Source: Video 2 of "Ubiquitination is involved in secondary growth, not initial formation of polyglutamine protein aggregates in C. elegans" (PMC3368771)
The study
The authors use C. elegans carrying a transgene for 82 glutamines fused to GFP (Q82::GFP), a protein prone to aggregation, expressed in body wall muscle cells from the unc-54 promoter. They follow the protein by time-lapse fluorescence microscopy in young larvae and test what the ubiquitination machinery does in aggregation.

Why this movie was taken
It is one of two example recordings of Q82::GFP in L1- and L2-stage larvae; the exact stage of this animal is not given. No RNAi or mutation is mentioned, so it is probably the basic Q82 strain. Single panel, GFP fluorescence only, shown in greyscale. The paper treats diffuse signal as putatively soluble Q82::GFP and distinct bright puncta as aggregates. Brightness and contrast were increased to show the diffuse material. Widefield epifluorescence, 10X lens with 2X optivar (200X total). 40 frames, one per minute, 40 min in all. Scale bar (upper left of the first frame) 10 µm.

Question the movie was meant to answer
Does the distribution of Q82::GFP in the body wall muscle change over this period, and if so where and how fast?

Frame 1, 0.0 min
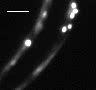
The body wall muscles of this young larva run lengthwise in bands beneath the hypodermis, each built of spindle-shaped mononucleate cells joined end to end; the two fluorescent strips are probably two such bands. The unc-54 promoter, which normally drives a muscle myosin heavy chain, keeps these cells making Q82::GFP. In other work, polyglutamine tracts this long tend to self-associate into ordered, poorly mobile aggregates, while chaperones and the ubiquitin-proteasome system handle misfolded protein. The recording asks whether still-diffuse protein moves into aggregates, and whether that happens gradually or abruptly.

The muscle is already in a mixed state. One band holds a large round aggregate and a smaller, dimmer focus, and the other holds five compact aggregates clustered along one stretch. The largest looks nearly 3 µm across, though saturation inflates that. Elsewhere Q82::GFP remains diffuse, filling long tapering stretches that probably correspond to individual cells, with brighter swellings where the cytoplasm may be thicker. Aggregates and diffuse protein are not cleanly separated: the muscle is faint on one side of the large round aggregate, but a bright diffuse strand runs right up to its other side, and haze flanks the upper cluster. The faint parts could be drained cytoplasm or simply thin cell ends. The bright neighbours may belong to other cells that the aggregates cannot reach, and they are the candidates for conversion.

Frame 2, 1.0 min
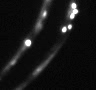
The smaller focus in the first band may be an aggregate still recruiting Q82::GFP. Within this minute its core goes from bright to nearly saturated and the saturated area widens, while the diffuse swelling beside it in the same band loses about 6% of its signal. The diffuse swelling beyond the large aggregate does not change over the same minute, so the loss looks local. If that holds, soluble protein is probably adding to an existing seed, which in polyglutamine generally goes faster than starting a new one. A single interval cannot rule out the focus simply tilting or drifting into better focus, since a small object responds strongly to that, so continued brightening with loss of nearby diffuse signal would be the real test.

The other aggregates keep their number and spacing, moving only slightly with the tissue, as expected for compact deposits; saturation would hide any further growth in them. The long diffuse stretches, including the lower part of the second band, show no new puncta, so Q82::GFP there remains putatively soluble.

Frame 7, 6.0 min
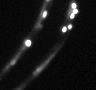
The smaller focus is behaving as a growing aggregate that draws soluble Q82::GFP from its surroundings, probably from its own cell's cytoplasm. It enlarges step by step over these five minutes into a broad, saturated oval, while the neighbouring diffuse swelling loses about a third of its signal and shrinks to a fainter, notched patch. This pairing is the test set earlier, and it favours recruitment over a focus shift. The lower stretches of both bands lose only about 5%, which also argues against general bleaching.

A local loss fits the anatomy: muscle cells do not share cytoplasm, and their gap junctions are too narrow for a protein this size, so each cell should draw on its own pool. Free GFP-sized protein would usually cross these few micrometres in seconds, so capture at the aggregate, or slow release from chaperones or small oligomers, probably sets the pace of minutes.

A further spot sharpens in the first band where it leaves the field. It brightens while the strand joining it to the growing focus fades on one side and persists on the other, so a second cell beside the first may also be aggregating, although the focus could be draining the same strand. The established aggregates look unchanged, though saturation could hide growth.

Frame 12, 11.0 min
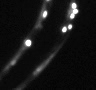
The fast phase of recruitment into the recently grown aggregate appears to be over. It gains little visible size over these five minutes, and the diffuse patch beside it fades by only about 15%, leaving a faint haze at roughly half its starting brightness. An aggregate that has used up the Q82::GFP it can reach would slow in this way, as growth depends on how much soluble protein remains. The remaining haze may be newly made protein, chaperone-bound protein or small oligomers that join slowly, or it may lie in an adjacent cell: the strand on one side of the aggregate keeps its signal while the one on the other side fades. Saturation could also hide continued growth, so the slow fading of the patch is the better evidence. The spot where the first band leaves the field keeps brightening slowly, which fits a separate aggregate still recruiting.

The cells farther along both bands keep their diffuse swellings, with no new puncta. Their Q82::GFP may lack a seed: in other polyglutamine work nucleation is rare and slow, so a cell can stay diffuse for long periods and then convert quickly. The established aggregates keep their number and arrangement, with no sign of fusing or dissolving.

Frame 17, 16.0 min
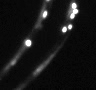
The muscle is close to a plateau, with no new conversion in these five minutes. The aggregate that grew earlier keeps its size, and the faint haze beside it barely fades, so rapid net recruitment in that cell has probably ended. The leftover Q82::GFP may be in balance, with new synthesis offsetting slow capture, or held in a form that joins poorly, such as chaperone-bound protein or small oligomers. Some of it could also belong to an overlapping neighbouring cell that the aggregate cannot reach, which fits the steady strand alongside the aggregate. The spot at the cropped end of the first band still brightens slightly although the tissue hardly moves, so slow recruitment may continue there.

Farther along both bands, the cells keep their diffuse Q82::GFP. The swelling in the second band changes texture slightly but forms no compact focus, as small muscle movements or focus shifts could explain. These cells remain candidates for conversion, and their steady signal suggests that bleaching is minor. The neighbouring established aggregates stay separate, consistent with solid deposits rather than droplets that merge readily.

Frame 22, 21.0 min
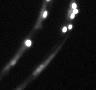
The diffuse cell in the second band may be starting to convert, though the evidence is so far brief. Its Q82::GFP stays smoothly spread through the swelling until about 18 min. From 19 min one edge of the swelling, about 2 µm from its brightest point, brightens a little each minute, and by 21 min it stands out as a second patch, roughly a quarter brighter than before. Local concentration of Q82::GFP into an early cluster could produce this, and would be the first step away from the diffuse state in a cell with no visible aggregate. The patch is still dim and blurred, far from a compact punctum, and the rest of the cell has not yet lost signal, so a small muscle twitch, or cytoplasm shifting around the nucleus or other organelles, could look the same. Steady brightening with loss of signal along the rest of that cell would favour aggregation.

The spot at the cropped end of the first band continues its slow rise. The established aggregates keep their size and spacing, and the haze beside the recently grown one persists, consistent with little net recruitment there.

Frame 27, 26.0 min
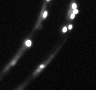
The diffuse cell in the second band is now converting: the faint patch suspected at 21 min has become a genuine aggregate. It barely changes until 22 min, stands out by 23 min, then brightens every minute to a saturated core by 26 min, staying at the same spot in the cell. Over the same minutes, Q82::GFP fades along the thin process extending toward the older aggregates, and the swelling's far end dims more mildly. The comparison cell in the first band keeps most of its signal, so bleaching or defocus is an unlikely cause.

This pattern suggests that one seed formed, or grew large enough to see, and then captured soluble protein from micrometres away. A long quiet period followed by rapid growth fits rare nucleation with fast elongation, though a seed too small to resolve could have existed earlier. The patch beside the aggregate persists, perhaps as protein not yet captured or held around the nucleus or other organelles. The established aggregates look unchanged.

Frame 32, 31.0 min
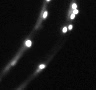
The converting cell is emptying its soluble Q82::GFP into the new aggregate. The aggregate widens each minute until about 29 min, then grows more slowly, although saturation could hide further growth. Meanwhile the process toward the older aggregates falls to between a third and a half of its level before conversion. The part nearest the aggregate leads, reaching its midpoint shortly after 27 min, and the part 12 µm away follows about a minute later. Diffusion therefore almost keeps the pool mixed, with only a shallow gradient toward the aggregate, so capture at its surface probably sets most of the pace, as proposed for the first cell.

The patch on the opposite side narrows and dims but persists. It may be slowly joining protein, like the haze left in the first cell, or partly blur from the bright deposit. Signal farther along the band remains and may belong to a neighbouring cell with its own pool.

The diffuse cell in the first band stays bright with no compact punctum, arguing against general bleaching. The visible switch, from the first brightening near 19 min to slower growth near 29 min, has taken roughly ten minutes and began at least twenty minutes after the first cell's, so cells probably convert independently. The spot at the cropped end of the first band also reaches saturation by about 30 min, a likely third conversion.

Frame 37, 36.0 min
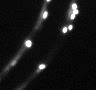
The newly converted cell in the second band is entering its plateau. Its process toward the older aggregates loses about another third of its remaining faint Q82::GFP, leaving roughly a quarter of the level before conversion by 36 min, while the aggregate gains little visible size, though saturation could hide the last additions. A slow tail like this is expected when capture depends on a shrinking soluble pool. The patch on the aggregate's other side softens and dims slightly but persists, as the haze in the first converted cell did, so both cells probably keep a fraction that joins poorly or is replaced by synthesis.

The diffuse cell in the first band still forms no compact punctum, and its signal rises by a few percent; a small focus change or continued synthesis could explain this, but bleaching could not. Its diffuse Q82::GFP reaches right up to the large round aggregate without draining into it, which suggests that a cell boundary separates them, although an aggregate that no longer captures protein would look the same. The established aggregates keep their size and spacing, and the spot at the cropped end of the first band stays saturated.

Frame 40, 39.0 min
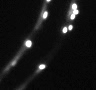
The muscle ends the recording on a plateau, with no new conversion in these last three minutes. The newly converted cell is nearly spent: its process toward the older aggregates stays faint, at about a quarter of its level before conversion, and its aggregate keeps its size. The patch on the aggregate's other side fades slightly into a smooth taper, continuing its earlier slow decline, so some remaining Q82::GFP may still be joining, although a small focus change could contribute.

The diffuse cell in the first band keeps its Q82::GFP, ending slightly brighter than it began, and still has no compact punctum, even though it expresses the same transgene. Across 39 minutes, soluble protein therefore moved into aggregates in local episodes at different times, rather than by gradual loss everywhere. Two were abrupt, lasting minutes; a probable third, at the cropped end of the first band, brightened more slowly over about half an hour. Rare seeding followed by fast capture probably explains the abrupt ones, though this is a small sample. No established aggregate visibly dissolved or merged, so conversion looks effectively one-way on this timescale.

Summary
Body wall muscle cells express Q82::GFP, which can stay diffuse or collect in compact aggregates. Both states coexist at 0 min. A small focus in the first band then grows into a broad saturated aggregate by about 6 min, while the diffuse patch beside it fades toward half its brightness and growth slows by 11 min. In the second band, a cell stays diffuse until about 18 min. One edge of its swelling brightens from 19 min, forms a faint patch by 21 min, saturates by 26 min and widens until about 29 min. The process toward the older aggregates empties over the same period, to about a quarter of its earlier level by 36 min. The simplest reading is that a seed captures soluble protein from its own cell, slowing as the pool runs down; nucleation itself is not resolved. A spot at the cropped end of the first band also brightens, slowly, to saturation by about 30 min. Established aggregates neither merge nor visibly dissolve, and another cell in the first band stays diffuse throughout. Timing therefore seems to be set cell by cell, although cell boundaries are inferred because no membrane marker is present.

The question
Yes: Q82::GFP moves from diffuse cytoplasm into aggregates, locally and within minutes. The movie answers this clearly for the second-band cell: 21 min shows the faint patch, 31 min the bright aggregate with its process depleted, and 39 min the plateau. The visible switch takes about ten minutes, with a slower tail. The first-band event (0 to 6 min) agrees, but its seed already existed. The diffuse cell in the first band ends slightly brighter than it began, which argues against bleaching or general loss. The paper's other example recording behaves alike: new aggregates rise mostly within a few minutes as the adjoining diffuse stretch fades, while other stretches do not. The answer is partial on rates, because saturation and contrast enhancement prevent mass balance, and on generality, because this animal gives two well-framed events.

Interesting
A fraction of Q82::GFP persists beside spent aggregates, including the second-band taper at 39 min. It may be chaperone-bound, oligomeric, newly made or in a neighbouring cell; blur could contribute. Beside the first-band aggregate, one strand fades while an adjacent one holds steady, which favours a neighbouring cell there. Persistence is fairly certain, the cause is not. Photobleaching recovery with a membrane marker would separate mobile, immobile and neighbouring pools.

The new aggregate arises at the edge of the swelling, about 2 µm from its brightest point, and stays there. Local structure, such as the nuclear envelope or organelles, might favour seeding or trap a seed. This is a guess from one event; nuclear and organelle markers across many conversions would test it.

The spot at the cropped end of the first band is probably a third conversion. It brightens by about 70% by 21 min, while the tissue shifts only a fraction of a micrometre, the surrounding muscle does not brighten and the strand beside it fades. Confidence is moderate, because the field cuts it off and later drift brings it further into view. Its slow rise contrasts with the abrupt second-band event, so capture rates may differ between cells. Wider, unsaturated z-stacks would test this and show whether neighbouring cells convert independently or in clusters.

